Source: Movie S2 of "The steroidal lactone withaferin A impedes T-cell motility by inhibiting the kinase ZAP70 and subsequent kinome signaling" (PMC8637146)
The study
The authors treat human T-cells with withaferin A (WFA), a steroidal lactone from Withania somnifera, and test what it does to their adhesion, motility and intracellular signalling when the integrin LFA-1 on the T-cells binds its ligand ICAM-1.

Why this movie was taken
It is the WFA-treated half of a flow assay; Movie S1 is the untreated half. Primary human T-cells (cultured blood lymphocyte blasts), pretreated with 1.25 µM WFA for 3 h, are pumped at a shear stress of 0.5 dyne/cm2 through a biochip channel coated with recombinant ICAM-1. Single grey-scale panel; no fluorescent marker is mentioned for this assay. For counting, the authors treat in-focus cells as adherent; flowing or nonadherent cells remain out of focus. One frame per second over 5 min; many frames in the file are repeats (about 308 distinct). No clock or scale bar is visible; flow direction is not stated, and the white band at the bottom is not explained.

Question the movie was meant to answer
Do WFA-treated T-cells attach to the ICAM-1-coated surface under continuous flow, and how do they behave there over time?

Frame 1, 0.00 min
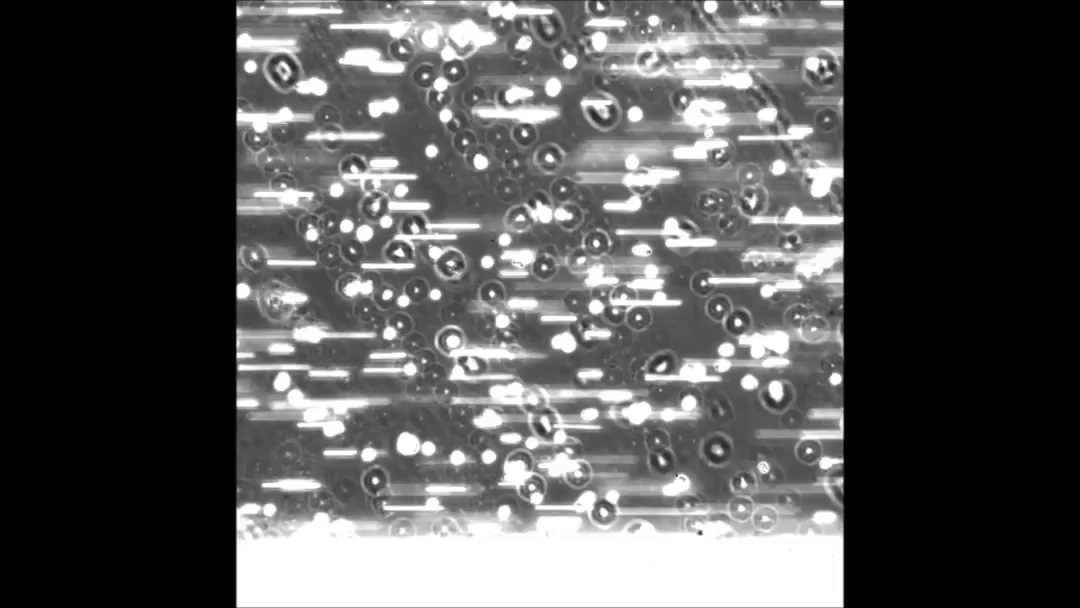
The system is the first step of T-cell arrest on a vessel wall, reduced to one integrin and one ligand. Primary human T-cell blasts flow over immobilised ICAM-1, with no selectins or endothelium to slow them. In normal T-cells, activating signals and talin/kindlin binding extend LFA-1 into a high-affinity form, and its link to actin lets the bonds bear load. A cell drifting near the wall can then hold against drag, spread and crawl. Here the cells have had 3 h in withaferin A, a reactive lactone known from other work to bind vimentin covalently, among other proteins, so the test is whether LFA-1 can still capture and hold them.

Cells are already passing in large numbers: many smear into parallel streaks within one exposure, and the differing lengths fit faster flow away from the wall and slower flow close to it. Between them sit compact, bright, round cells without smear, candidates for arrest or very slow movement. They look rounded rather than spread or polarised. The unsmeared ringed bodies with a central spot are out of focus, so they are probably cells or debris resting at another depth, not ICAM-1-bound cells. One frame cannot separate firm adhesion from a brief pause; persistence in later frames will.

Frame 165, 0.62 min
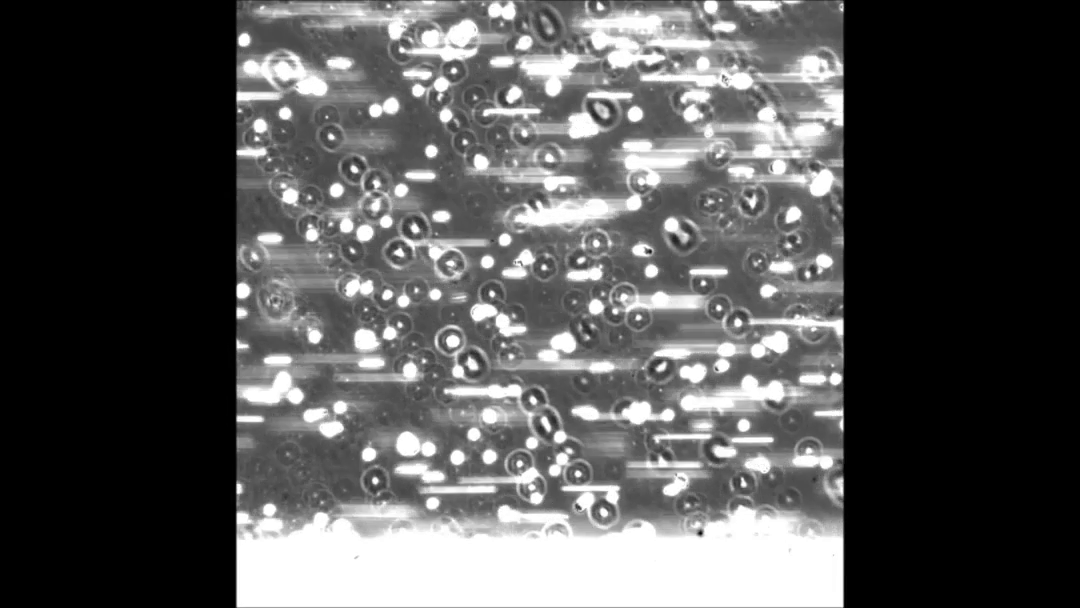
LFA-1 is still capturing and holding treated T-cells: the compact round cells seen at the start keep their places 37 s later, while others stream past as streaks. That persistence rules out a brief pause for these cells and makes adhesion the best reading. It is probably carried by LFA-1–ICAM-1 bonds, though this half of the assay alone cannot exclude nonspecific sticking. Capture outpaces loss already: about nine new sites fill in this interval, one of them at lower left by a body larger than a single cell, and only one newly stopped body at right lets go again, after roughly 20 s.

What the held cells mostly do not do is change shape. Most remain round and bright, without clear spreading or crawling. A few had a dark edge from the start, and one right of centre gains a dark end, perhaps where it is starting to flatten, which would need actin-driven protrusion. It is too early to call this slowness a drug effect.

The out-of-focus ringed bodies also stay fixed, supporting the view that they rest at another depth.

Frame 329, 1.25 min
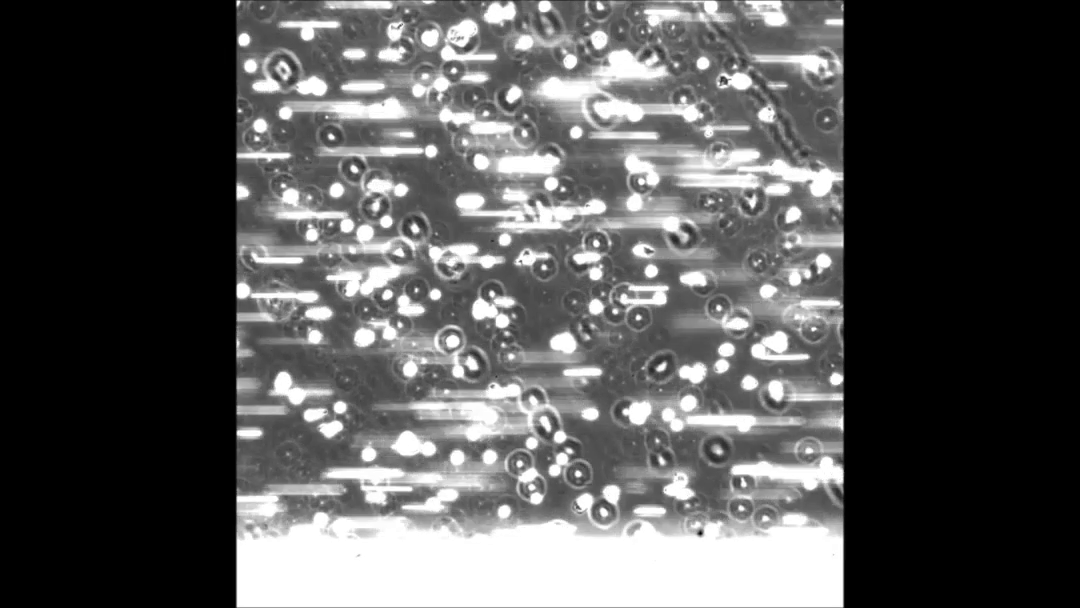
LFA-1 goes on holding the treated cells against drag. The round cells from the previous frame keep the same neighbours and mostly stay within a small fraction of a cell diameter, even with other cells streaming past. Such a hold needs little strength: I estimate tens of piconewtons of drag on a lymphocyte-sized cell at this shear, which a modest cluster of LFA-1–ICAM-1 bonds could bear.

About six more sites fill and no established cell leaves its site bare, so attachment is a net gain.

The cells engage the surface without clearly moving on to crawling. In other work only about a fifth of activated human T-cells migrated on ICAM-1, at about 5 µm/min, roughly half a cell diameter per minute (PMC3428288, without flow), so this interval is short for judging migration. A few cells do respond at the contact. The cell right of centre extends its dark end into a pointed tip, and one at upper right, against a bright neighbour, turns from mottled to a dark, irregular body. Local flattening by actin-driven protrusion is the likeliest reading, though injury could also dim a cell.

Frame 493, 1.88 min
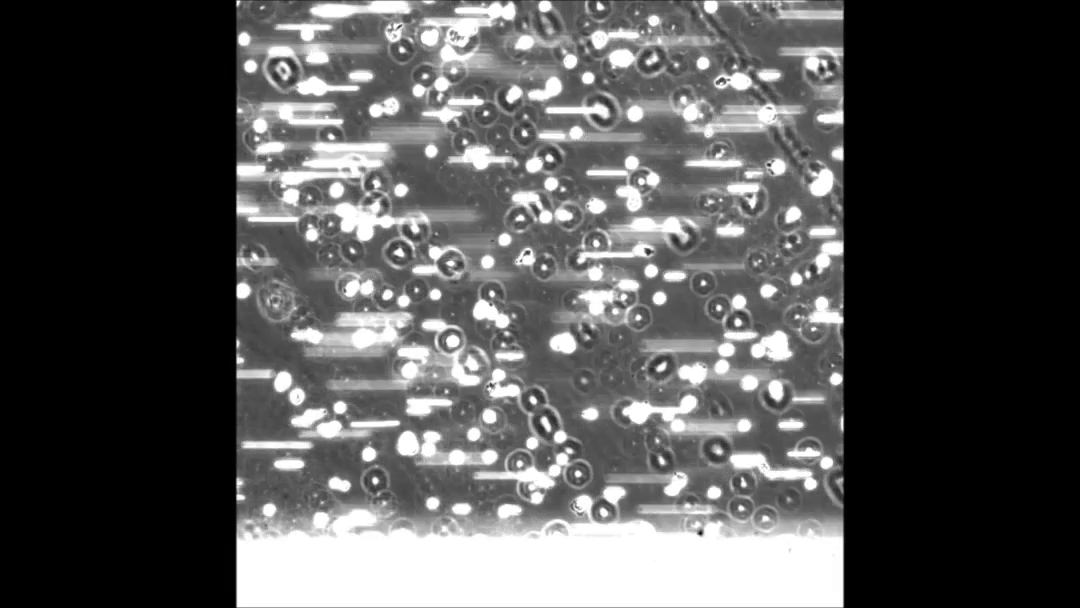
LFA-1 keeps the treated cells anchored, but few go beyond anchoring. The held cells stay within a fraction of their own diameter while others stream past, and many have now kept their places through two or more intervals. At the pace given earlier, a migrating cell should have moved about its own diameter since the start. But many activated T-cells do not migrate on ICAM-1 at all, so staying put is weak evidence of a block; slow crawling or a delay before polarising also remain possible.

Capture continues at about seven new sites. One compact cell in the upper middle of the field appears late in the interval and then holds, and a body larger than one cell lodges against a held cell left of centre.

A minority do respond to the contact. A bright cell right of centre turns mottled and then grey and stays so, one at lower left shows a ring with a dark spot, and one below and left of centre breaks up into dark spots. The dark cell at upper right draws out into a teardrop whose tail runs to its bright neighbour. Loss of the bright, rounded look fits local flattening against ICAM-1, probably by actin remodelling. The dark end of the cell right of centre hardly advances.

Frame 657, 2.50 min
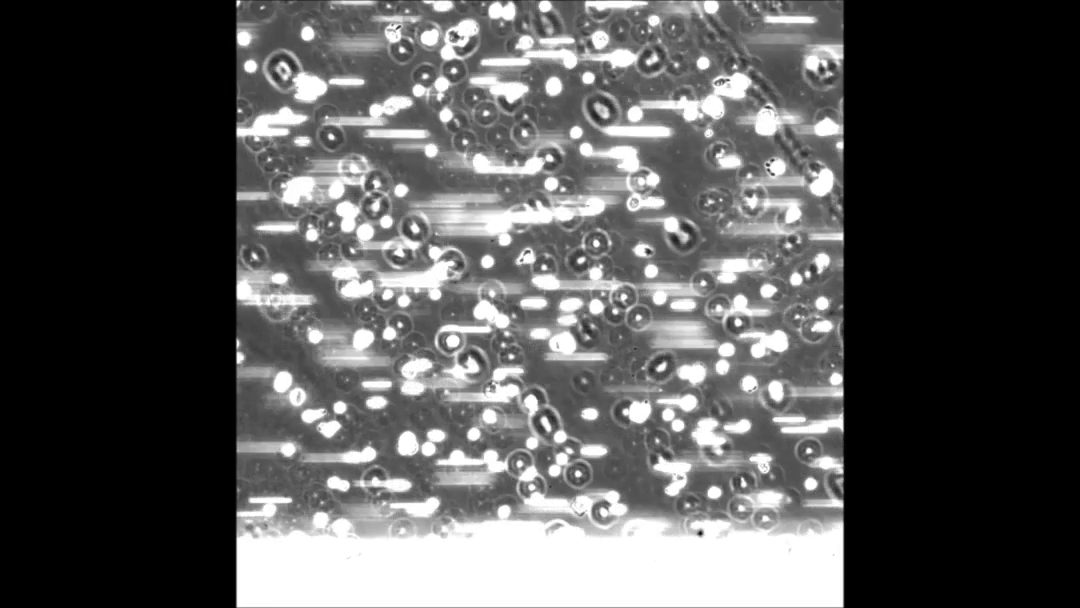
LFA-1 keeps holding the treated cells at fixed sites halfway through the recording, and crawling still does not follow. Isolated round cells and the tight group left of centre keep their spacing, so drag neither rolls nor peels them away. Such groups may be helped by cell-to-cell LFA-1 bonds, since activated T-cells carry ICAM-1 themselves, but cells landing side by side, or landing already clumped, would look the same. About seven further sites fill, including a large clump at upper right, and none empties, so the attached population is still growing.

Contact responses remain local and few. The cell right of centre is now a grey ring with a small bright centre, and the lower-left cell shows a slit-like dark middle. One cell near the right side, dark along one edge since early on, builds that edge into a row of dark beads, and another, lower on that side, gains dark spots along its lower margin; these are probably ruffles or blebs. The dark end of the cell right of centre begins to shrink. None of these cells moves off. Stalled spreading fits, but injury or leakage could also dim a cell.

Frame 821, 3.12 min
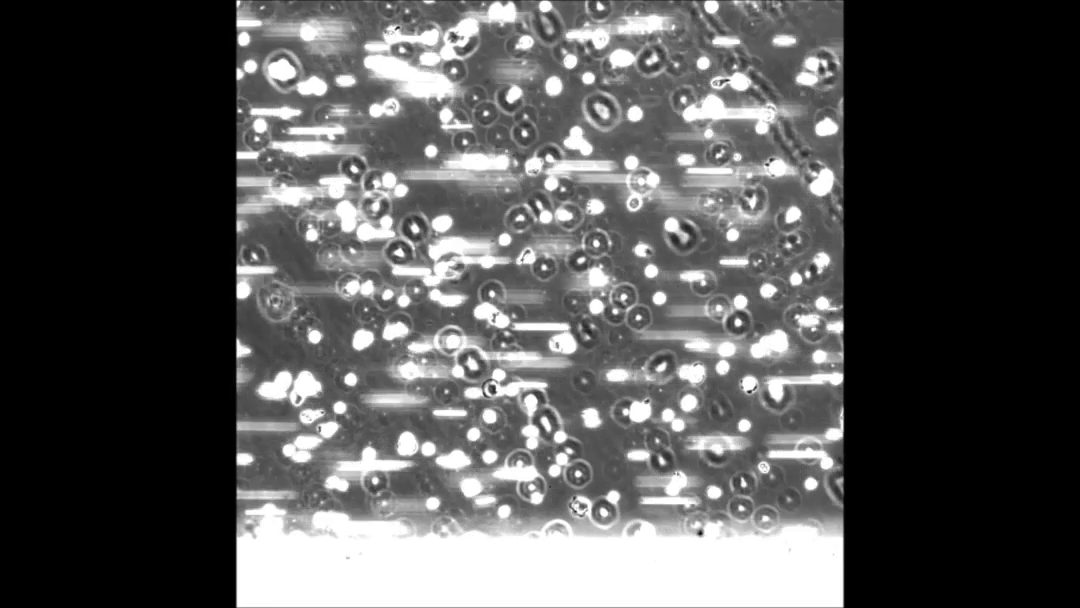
LFA-1 is still recruiting treated cells as well as holding them, and this is the busiest interval, with about eleven new sites. Beside the slit-centred cell at lower left, a bright mass several cells in size is absent one second and in place within about two, then persists. That speed means a clump formed in the stream probably landed whole, rather than cells joining one by one. Activated T-cells can stick to each other through LFA-1 and ICAM-1, so the clump may itself be LFA-1's work. Another lobed clump stops at upper left late in the interval, over an out-of-focus body, so its contact with ICAM-1 is less certain.

The contact response is broadening modestly. A round cell left of and below centre changes from mottled to a dark-centred ring, a neighbour nearer the centre becomes a dark body inside a bright rim, and several others show dark patches or edge spots. The upper-right teardrop keeps its tail on the neighbouring cell. Actin-driven flattening remains plausible, though blebbing or injury could look similar.

Most held cells stay round, and none clearly crawls away, so attachment still does not lead to evident migration.

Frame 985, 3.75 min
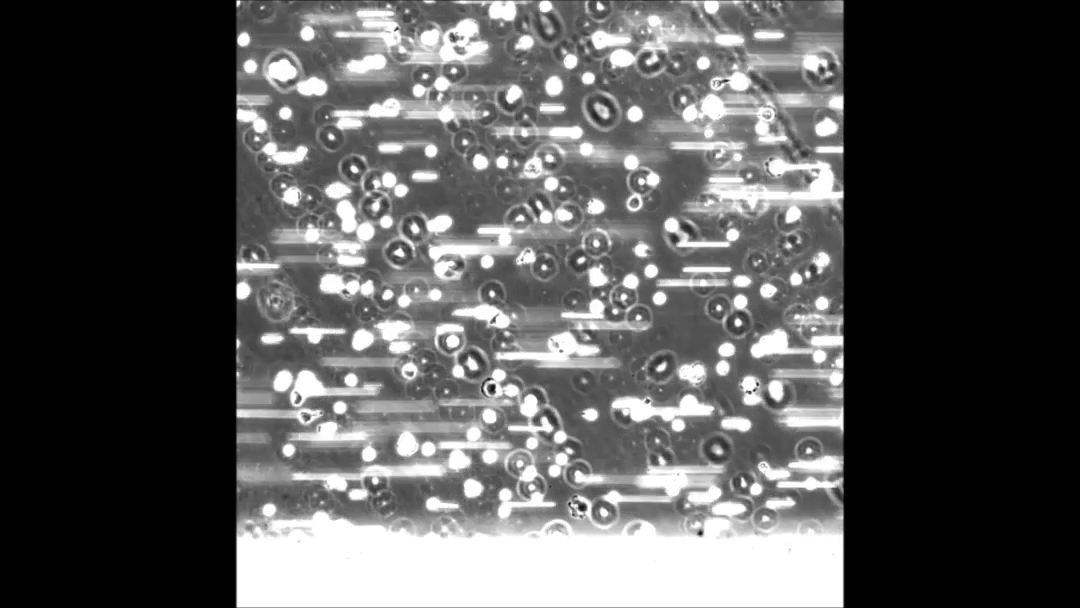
LFA-1 still holds the treated cells in place. A new cell stops near the middle of the field partway through the interval, between held cells but touching none, and stays; about three others arrive elsewhere. Retention looks complete: no held cell leaves its site bare, and bright shapes that flash at the edge of the lower-left cluster are cells streaming past it.

A second cell, just below that cluster and elongated since the start, loses its bright body and shows as a dark-centred teardrop. Its tail points the same way along the flow axis as the persistent upper-right teardrop's. With flow direction unknown, a tail pointing downstream would suit a trailing uropod, and a body hanging downstream of its tail would suit a membrane tether under drag, so alignment alone does not decide. The upper-right tail ends on a neighbouring cell, which may be its anchor.

Near the lower margin, another cell with a long-standing beaded edge becomes dark, and an upper-right cell opens into a grey-centred ring. Flattening, ruffling, blebbing or injury could explain these changes. Shape activity is spreading slowly among anchored cells, but most remain round and none evidently crawls.

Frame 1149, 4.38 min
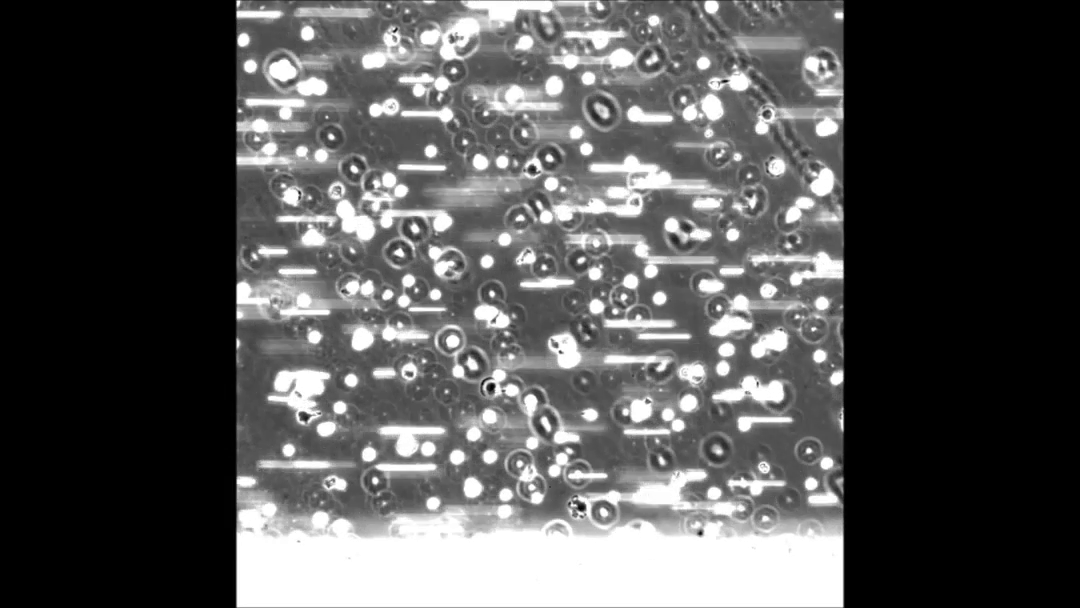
LFA-1 still holds and recruits treated cells, while more of the held cells change state without leaving their sites. Early in the interval a bright body about two cells in size lodges, within a second or two, against the mottled cell just below the middle of the field and stays. It is one of about six arrivals, most of which land as single cells elsewhere.

The clearest response is above the centre, where a long-held mottled cell turns dark with a beaded edge within about 20 s and remains so. Flattening by actin-driven protrusion could do this, but its footprint hardly grows, so blebbing or loss of membrane integrity remains possible. A small ring at upper right also darkens.

The teardrop below the lower-left cluster becomes a dark, irregular body and keeps its tail at about the same length, as does the upper-right teardrop. Darkening with the shape retained fits thinning of the body, with a tail that stays anchored; injury is the alternative.

Most held cells remain round, and even those changing shape do not clearly crawl. Late onset alone therefore explains less of the missing migration, though Movie S1 is needed to blame the drug.

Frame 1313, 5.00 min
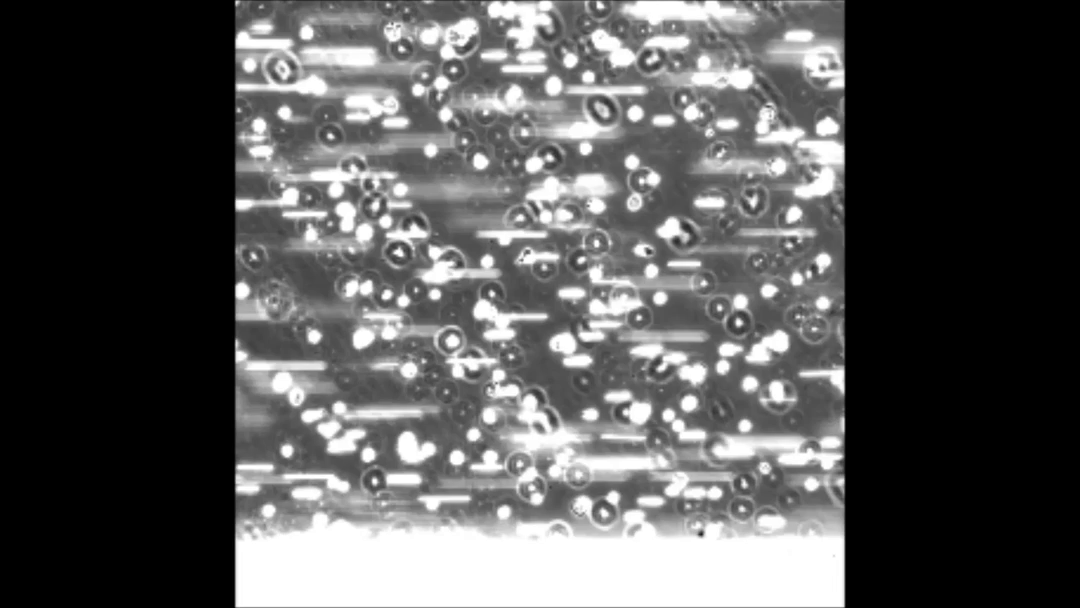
LFA-1 keeps the treated T-cells anchored and goes on capturing to the end of the live recording. About six more bodies stop, including a clump beside the out-of-focus body at the left edge. All of the 94 isolated round cells followed from the first seconds still occupy their sites, so retention under this drag is essentially complete. The still that closes the movie repeats, slightly blurred, a moment near 2.2 min, so the cells it lacks and the brightness it restores are not biology.

The dark cell above centre, the dark teardrop at lower left and the dark ringed cell below and left of centre all persist to the last live frames, as does the clump over the out-of-focus body at upper left. The out-of-focus bodies look unchanged, so the darkening is a lasting change in the cells, most likely flattening or injury.

It stays rare: four of those 94 cells have lost more than half their central brightness, against 24 of 75 untreated cells in Movie S1, many of which flatten into dark, irregular or elongated shapes. WFA therefore does not abolish adhesion here. It probably impairs the cytoskeletal remodelling needed for spreading. Leaving the site is a poorer test, since the 75 untreated cells do not vacate theirs within five minutes either.

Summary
T-cells pumped over ICAM-1 can stop if LFA-1 on their surface forms enough bonds to resist drag. Normally, actin remodelling then lets them spread, and some of them crawl.

Here WFA-treated cells stream past as streaks at every time point, while compact round cells stay put among them. All 94 isolated cells followed from the first seconds still hold their sites at about 4.98 min, and most have moved only a few per cent of a cell diameter. More than 50 further sites fill steadily over the five minutes, some with single cells and some with ready-made clumps, and apart from one stop of about 20 s early on, no clear release was found. The closing still repeats a moment near 2.2 min and is not the 5.00 min state.

Shape changes stay local and last. A cell right of centre turns from bright to a grey ring by 2.50 min. An upper-right cell is a teardrop by 1.88 min and a lower-left one by 3.75 min. A cell below and left of centre is dark by 3.12 min and one above the centre by 4.05 min. Most other held cells stay round and bright.

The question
Yes: WFA-treated cells attach to the ICAM-1-coated surface under flow, accumulate, and hold for minutes, staying mostly round and almost stationary. The same cells seen from 0.00 to 4.98 min show holding; the arrivals in every interval show new capture.

Movie S1 helps with behaviour. Untreated cells also keep their sites, so holding without travel is not special to WFA. But 24 of 75 untreated cells lose over half their central brightness and many become dark and irregular or elongated, against 4 of 94 treated cells, so the missing step is chiefly spreading. Movie S1 has lighter cell traffic and different brightness and focus, and each movie is one field, so the two cannot settle whether WFA lowers attachment. Nor can they prove that LFA-1 carries it, which needs an LFA-1 block or an uncoated channel.

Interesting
1. Holding without spreading. Weak force-bearing bonds may survive while actin or vimentin remodelling fails; in fibroblasts WFA pulls vimentin to the nucleus and also alters actin and microtubules (PMC3376126). I am confident cells hold and rarely flatten, and moderately confident that WFA is the cause. Repeat matched channels, image F-actin, vimentin and footprint by interference reflection, and use LFA-1 activation antibodies.

2. Clumps landing whole, at lower left (2.68 min), upper left (by 2.88 min) and below the middle (3.82 min). Each appears at full or nearly full size, two of them within about two seconds, so cells probably stuck together upstream, perhaps through LFA-1 and ICAM-1 on each other; capture by a held cell may still help. My confidence is moderate. Count clumps in the inflow and block ICAM-1 on the cells only.

3. Teardrops with tails aligned along the flow axis, and lasting dark or beaded cells. These could be uropods, tethers, flattening, blebs or injury; I am confident of the shapes and their persistence, not the cause. Record flow direction or reverse it, label membrane and actin, and add a viability dye.

